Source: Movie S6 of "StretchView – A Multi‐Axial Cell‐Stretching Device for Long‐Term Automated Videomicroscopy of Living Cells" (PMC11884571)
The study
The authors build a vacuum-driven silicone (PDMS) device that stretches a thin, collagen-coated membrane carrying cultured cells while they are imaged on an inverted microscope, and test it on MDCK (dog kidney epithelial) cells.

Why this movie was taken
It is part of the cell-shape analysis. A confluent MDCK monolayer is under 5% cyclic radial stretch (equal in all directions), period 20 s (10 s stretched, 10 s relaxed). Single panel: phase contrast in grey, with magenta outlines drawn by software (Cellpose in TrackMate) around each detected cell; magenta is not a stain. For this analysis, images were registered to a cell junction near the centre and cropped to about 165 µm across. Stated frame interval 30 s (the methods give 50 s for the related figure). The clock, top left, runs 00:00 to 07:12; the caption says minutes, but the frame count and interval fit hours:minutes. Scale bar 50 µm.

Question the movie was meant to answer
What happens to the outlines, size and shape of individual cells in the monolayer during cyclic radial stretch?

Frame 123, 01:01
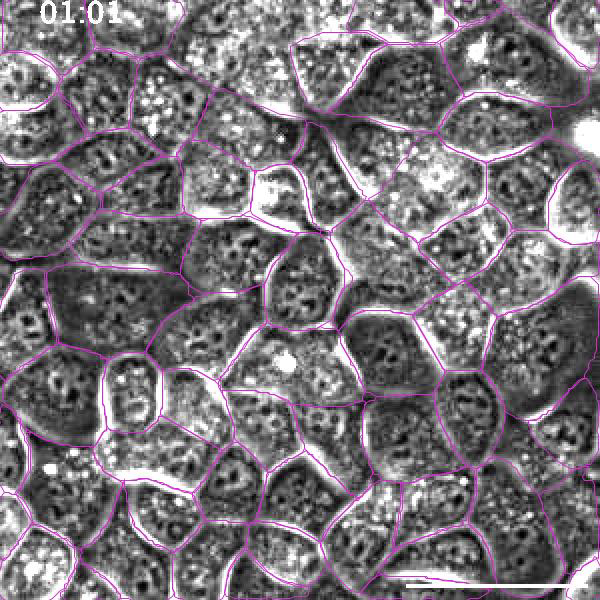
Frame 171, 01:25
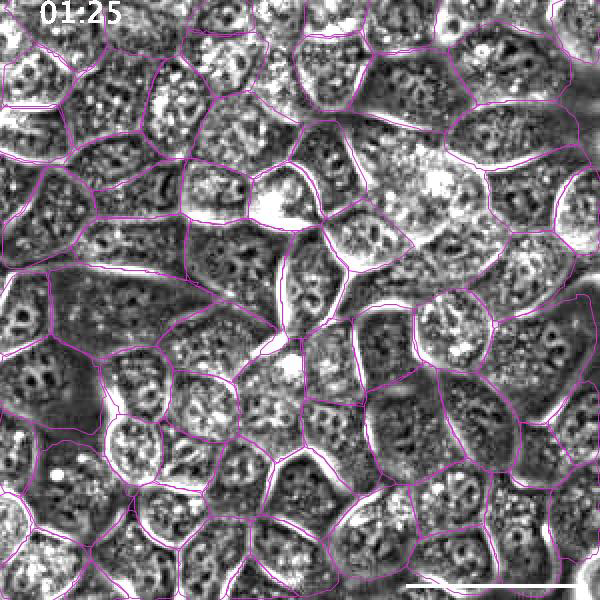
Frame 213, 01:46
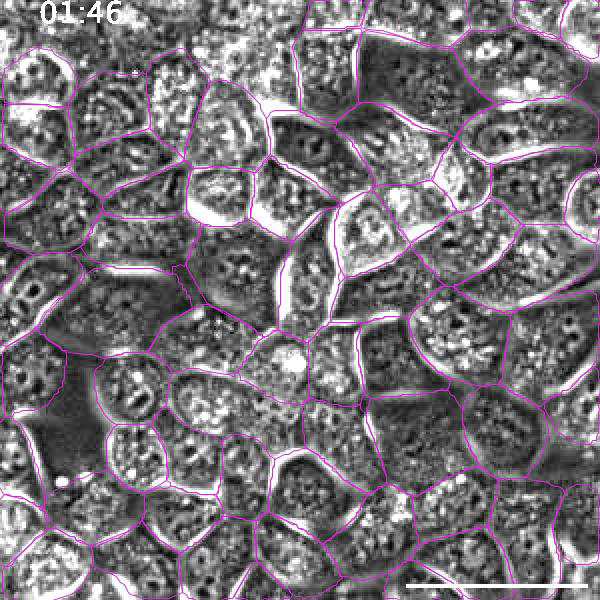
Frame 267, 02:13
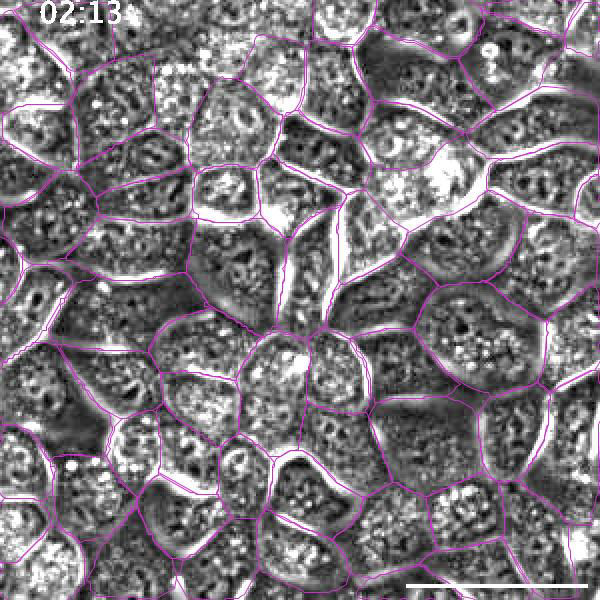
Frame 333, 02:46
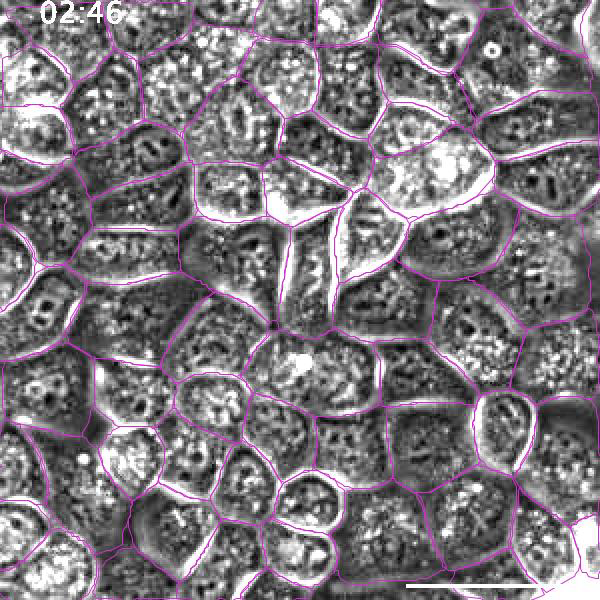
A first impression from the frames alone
The expected 5% strain is missing between frames of opposite parity. A 30 s interval with a 20 s stretch period (or the 50 s in the methods) advances half a cycle per frame, so odd and even frames should alternate between stretched and relaxed if timing is exact. Frames 123 and 124 overlay closely in the close-up, with no clear 5% change in cell size. Read by eye, the granule-to-ring distance of about 100 µm is the same within roughly 1% in odd frames (e.g. 333, 635) and even frames (e.g. 272, 346, 420). Inference: acquisition is phase-locked, registration removed scale, or little strain reached this field. If so, outline changes here are slow remodelling and cannot report the elastic response. This adds to the notes, which treated phase as simply unknown.

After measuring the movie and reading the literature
Missing stretch comes from skipping alternate movie frames
The cell layer's stretch seemed to be missing because the decoded movie keeps only every second frame, all caught in the stretched half of the cycle; the whole-field movie of the same recording shows the layer changing length by about 6.4% in all 73 pairs of frames.

A sheet of MDCK cells that is stretched and released every 20 s should look larger in one phase than the other. The first reader saw no size change between odd and even frames of Movie S6 and proposed locked timing, scale-removing registration, or strain that never reached the cells.

The needed comparison cannot be made here: the decoded movie contains only odd frames, and a request for frame 124 returns frame 123. Odd frames lie 60 or 100 s apart, a whole number of cycles, so they must share a phase. Among them the layer is constant: 432 of 432 steps are below 0.3%, while the same measurement recovers a synthetic 5% stretch as 4.7-5.1%. That null is genuine but says nothing about stretch.

Movie S2 shows the whole field of the same recording in both phases. Thirteen of 13 S6 frames match S2 at 50 s per frame, not the captioned 30 s. In S2, 73 of 73 pairs 50 s apart differ by 6.31-6.40%, unchanged from start to end. Single-phase S5 and S4 and stationary S3 change by at most 0.09% per step. So strain did reach this field.

Which phase do the odd S6 frames show? An early fixed-scale match favoured relaxed at 13 of 13 times, and a coarse scan favoured stretched in 3 of 4. A proper affine fit with the drawn outlines masked settles it: 37 of 37 frames match the stretched image better, at the scale the bars predict and with no distortion, whereas the relaxed image needs the unequal x and y change measured in S2.

The paper reports the effect. Figure 7A shows this field alternately unstretched and stretched, Figure 7B,C plots the oscillation, and the text gives about 10% in area. Registration did not remove it from the plotted data, so the claim that these outlines cannot report the elastic response does not hold for the full recording.

Three label points follow. S6 covers 12 h, not 7 h 12 min. S5, labelled 0-6 h, also covers 12 h. The first frame is stretched although the S2 caption and the text call the zero point unstretched, so Figure 7C appears normalised to a stretched reference (inference). These concern bookkeeping; whether Figure S4's time axis inherits the S5 clock could not be checked, because the supplement's figures could not be displayed.

What remains untested is the even S6 frames themselves; cells there should be about 6% shorter than in the neighbouring frames. The finding is a sampling artefact over an effect already reported.

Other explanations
(a) Registration removed scale: about 1%. Methods describe alignment to one junction then cropping, and Fig. 7B,C, made from these crops, keeps the oscillation. Not tested on S6 even frames. (b) Little strain reached this field: below 1%; S2 contains the field and strains 6.4%. (c) Acquisition locked to one phase: true of the odd frames, but the recording holds both phases (S2, Fig. 7A); about 1% for the full S6 file. (d) Strain faded over hours: below 1%; S2 first ten pairs -6.34%, last ten -6.37%. (e) Insensitive method: rejected by the synthetic control and by S2.

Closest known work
PMC11884571 (source; opened) is nearest: it reports and plots the oscillation in this same field. Nothing biological is left as new; only the label errors remain. PMC8292395 (opened, passages): imaging synchronised to the stretch cycle in NRK cells; same timing principle, uniaxial, about reorientation. PMC4605784 (opened, passages): fibroblast area follows membrane area strain, slightly below it; incremental equibiaxial stretch. PMC8630312 (abstract only): uniaxial stretcher for epithelial time-lapse.

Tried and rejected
Searched the sandbox for the AVI to recover even frames: absent. Direct matching of S6 into S5: no match (correlation about 0.07). Fixed-scale and coarse-scale phase matching of S6 to S2: ambiguous or favouring relaxed, replaced by the affine fit. Granule-to-ring distance as a strain gauge: markers move, one mis-pick. S7 for even frames: odd-only. Supplement page images: not viewable.

